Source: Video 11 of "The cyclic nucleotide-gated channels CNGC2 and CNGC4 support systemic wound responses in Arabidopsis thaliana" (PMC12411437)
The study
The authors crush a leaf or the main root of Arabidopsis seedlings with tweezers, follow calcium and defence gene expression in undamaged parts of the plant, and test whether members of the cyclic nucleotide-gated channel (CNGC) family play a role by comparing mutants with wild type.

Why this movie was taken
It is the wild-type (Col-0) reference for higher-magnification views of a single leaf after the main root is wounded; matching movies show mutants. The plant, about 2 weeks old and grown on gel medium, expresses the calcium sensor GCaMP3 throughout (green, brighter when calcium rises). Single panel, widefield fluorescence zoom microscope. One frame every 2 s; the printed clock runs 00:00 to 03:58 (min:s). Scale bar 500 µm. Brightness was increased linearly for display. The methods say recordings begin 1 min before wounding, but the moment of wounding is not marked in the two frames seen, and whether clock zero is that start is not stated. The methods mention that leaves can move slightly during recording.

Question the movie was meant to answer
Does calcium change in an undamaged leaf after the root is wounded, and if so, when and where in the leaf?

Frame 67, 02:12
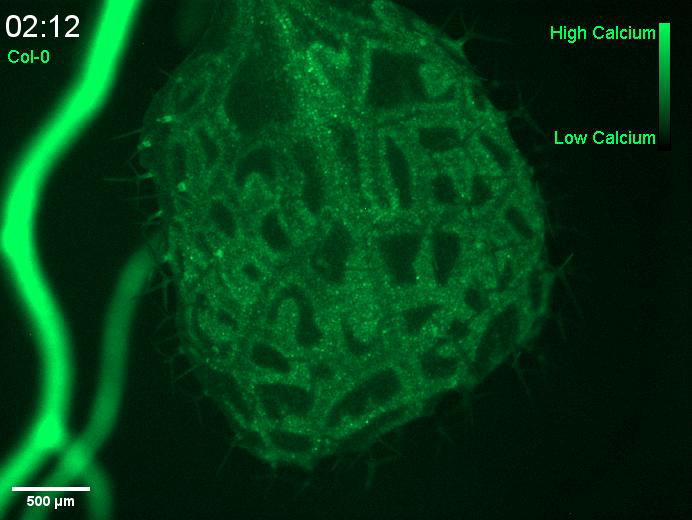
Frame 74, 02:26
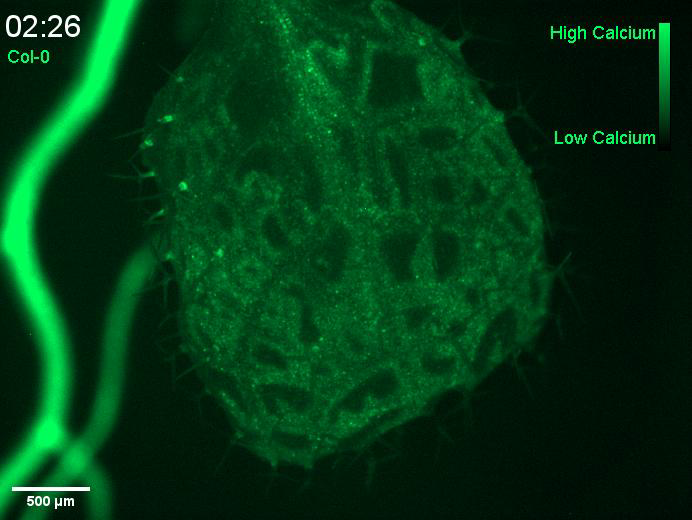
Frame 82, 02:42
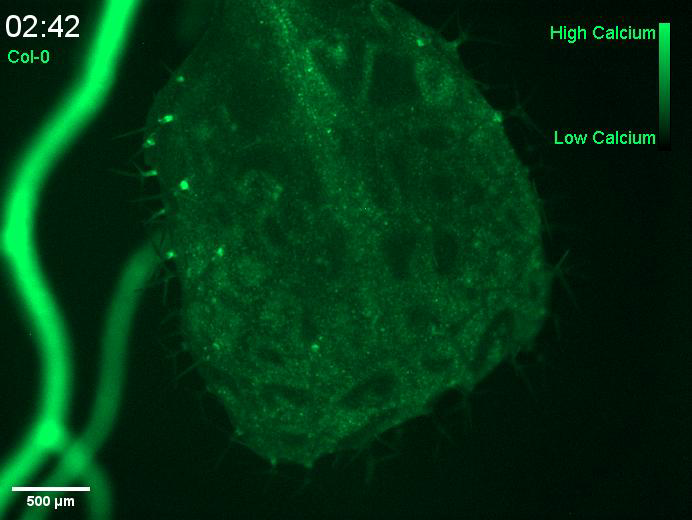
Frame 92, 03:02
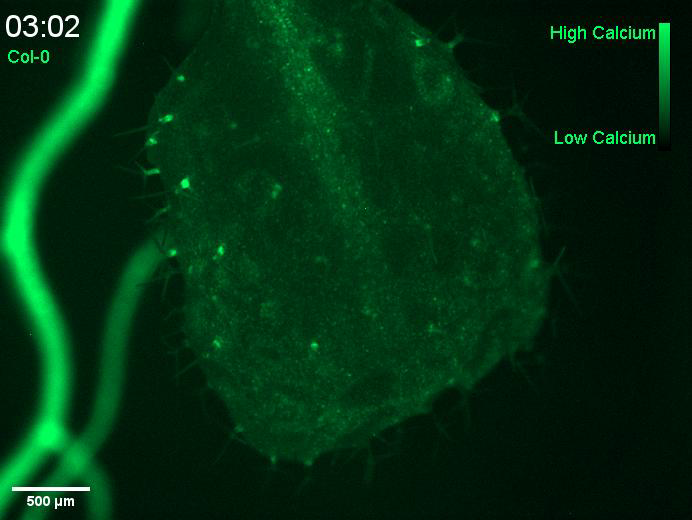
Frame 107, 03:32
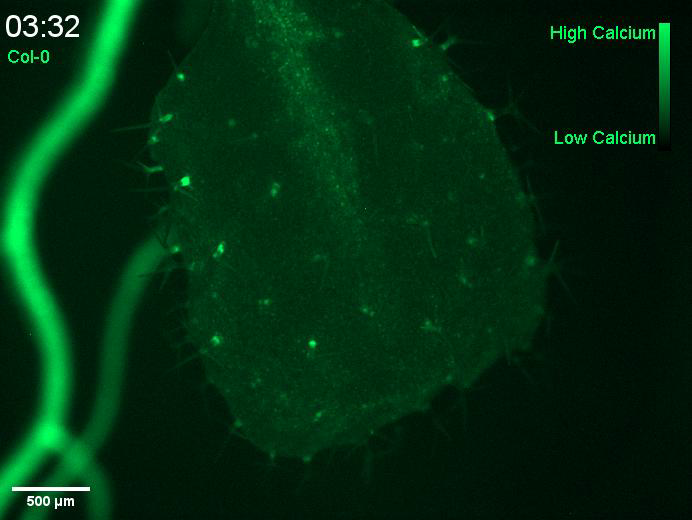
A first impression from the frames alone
Trichome bases brighten late and one by one, while the mesophyll around them is losing calcium. Seen: from about 02:12 several trichome bases rise to two to four times their earlier contrast, out of step with each other and after the veins beneath them have dulled. No wave spreads from them into neighbouring cells. Established: trichomes and their surrounding cells raise calcium when mechanically stimulated. Inference: trichome or socket cells have their own delayed response to the root wound, possibly from a solute reaching the epidermis late, or from strain as the blade curls. The background mentions only a leaf calcium change, so a separate epidermal phase is unexplained.

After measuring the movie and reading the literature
Some leaf hairs light up after the wave
In one wild-type leaf, after a calcium wave triggered by crushing the root had peaked, 9 of 26 tracked leaf-hair spots grew two to four times brighter than before the wound while their surroundings dimmed; whether this is calcium or partly the leaf curling under the microscope is not settled.

Crushing the main root of an Arabidopsis seedling sends a calcium wave through the veins of an undamaged leaf and into the tissue between them. The first reader saw leaf hairs (trichomes) light up later. The brightening is real, but its cause cannot be settled here: the movie has no calcium-insensitive colour, no sham pull and no restrained leaf.

I chose 26 spots before the wound, so late brightness could not bias the choice. Nine ended at 2.1 to 4.0 times their earlier integrated light; none had risen above 1.4-fold in the minute before. Measured against the moments just after the leaf jolted, the count is six. Seventeen did not respond, some of them next to responders. In all nine responders the half-rise came after the surrounding tissue had peaked, with 27 to 84% of the tissue's rise still present. Responders are not confined to the margin, and in side view the stalk lights up too. In four trichomes examined, tissue beyond 8 pixels returned to near baseline; the ring just inside that stayed raised in two, so a very short spread is possible.

Focus alone is unlikely. Three interior or near-interior trichomes gained 2.7 to 4.0-fold with area within 6%. But area grew in four of nine, so tilt may contribute.

The cause is where the evidence turned against the more exciting reading. Responders tend to sit where the leaf is most foreshortened (rho -0.45, p 0.02, n=26), which favours curling, either straining the hairs or tilting them. It is not decisive: three of the most foreshortened trichomes stayed flat. A late-arriving chemical would explain the order of events but not why most trichomes ignore the wave, and their timing hardly followed its arrival.

The event appears in few trichomes of the two mutant movies: 1 of 25 or 0 of 25 in cngc2-1, depending on baseline, and 2 of 24 in cngc4-1. Those leaves also deform less, and each genotype is one leaf, so nothing follows about the channels.

The paper's Figure 6A shows these bright hairs, without comment in the passages and captions read; Figures 4 and 5 plot whole organs only. The nearest published result is that a touched trichome raises calcium in stalk and base. What remains new is a delayed, apparently local rise without deliberate touch after a distant wound. Seven literature searches found no such case, in open papers only. I therefore call it probably a new setting of a known sensitivity.

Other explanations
1. Strain from curling (best, ~50%). For: projected narrowing of 8.5% and 4.9% on two axes in Col-0, 2.8% and 0.2% in cngc2-1, 4.1% and 0.8% in cngc4-1; local foreshortening tracks response; touch raises trichome calcium in opened papers. Against: strongly foreshortened neighbours 29, 41 and 60 (area ratio 0.65-0.73) end at 0.7-1.0x; total displacement does not predict response (rho -0.05); the abrupt jolt gave no prompt rise. 
2. Late-arriving ligand (~25%). For: rise follows the local wave in 9 of 9. Against: 17 of 26 do not respond though the wave passed; timing against arrival rho 0.34, p 0.31. 
3. Optical: tilt turns stalks, or focus (~20%). For: foreshortening correlation, rods rotate in 23 and 31, area grows in 4 of 9. Against: 59, 13 and 47 gain 2.7-4.0x with area within 6%. 
4. Spontaneous trichome activity (~5%). None in 26 spots over one minute pre-wound; too short to exclude. 
5. Contrast illusion: rejected, raw core of #59 rises 82 to 199. 
6. Contact with the root-like organ: rejected for 13, 59, 36, which are far from it.

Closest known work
Nearest: PMC10511701 (opened, passages). Same sensor, GCaMP3; gently touching a trichome raises calcium in its stalk by 30 s, then base and nearby epidermis, GLR-dependent. Same: trichome stalk and base brighten. Left as new: no deliberate touch, a distant root wound, delay behind the leaf wave, and no spread seen beyond 8 px. 
PMC8904797 (opened, passages): flicked or brushed trichomes start concentric calcium waves; cites skirt-cell oscillations. Differs: direct stimulus and outward wave. 
PMC9586480 (opened, passages): wound and trichome-touch waves explained by amino acid diffusion and flow through GLR3.3; no returned passage describes a delayed trichome response. 
PMC11850895 (opened, 'trichome' no match). 
PMC5614317 (search hit only, not opened). 
If curling strains trichomes, this is a new setting for known touch sensitivity.

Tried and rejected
Low-threshold spot list ran out of time and mixed in noise. Backward tracking lost spots across the jolt, redone. cngc4-1 pre-wound tracks were broken by its jolt, so spots were chosen after it. Spots chosen at cngc2-1's blurred jolt frame gave a falsely low baseline; re-measured at frames 35-38 they give 2 of 19. By smoothed maximum the mutants give 3 of 25 and 2 of 24 against 11 of 26. Two cngc2-1 tracks converged on one trichome, counted once. Fisher p for Col-0 against mutants was 0.008, then 0.002 after that correction, but baselines differed and trichomes within a leaf are not independent, so I draw no genotype conclusion. My first report said spot area hardly changed in most responders; that was wrong (4 of 9) and is corrected.

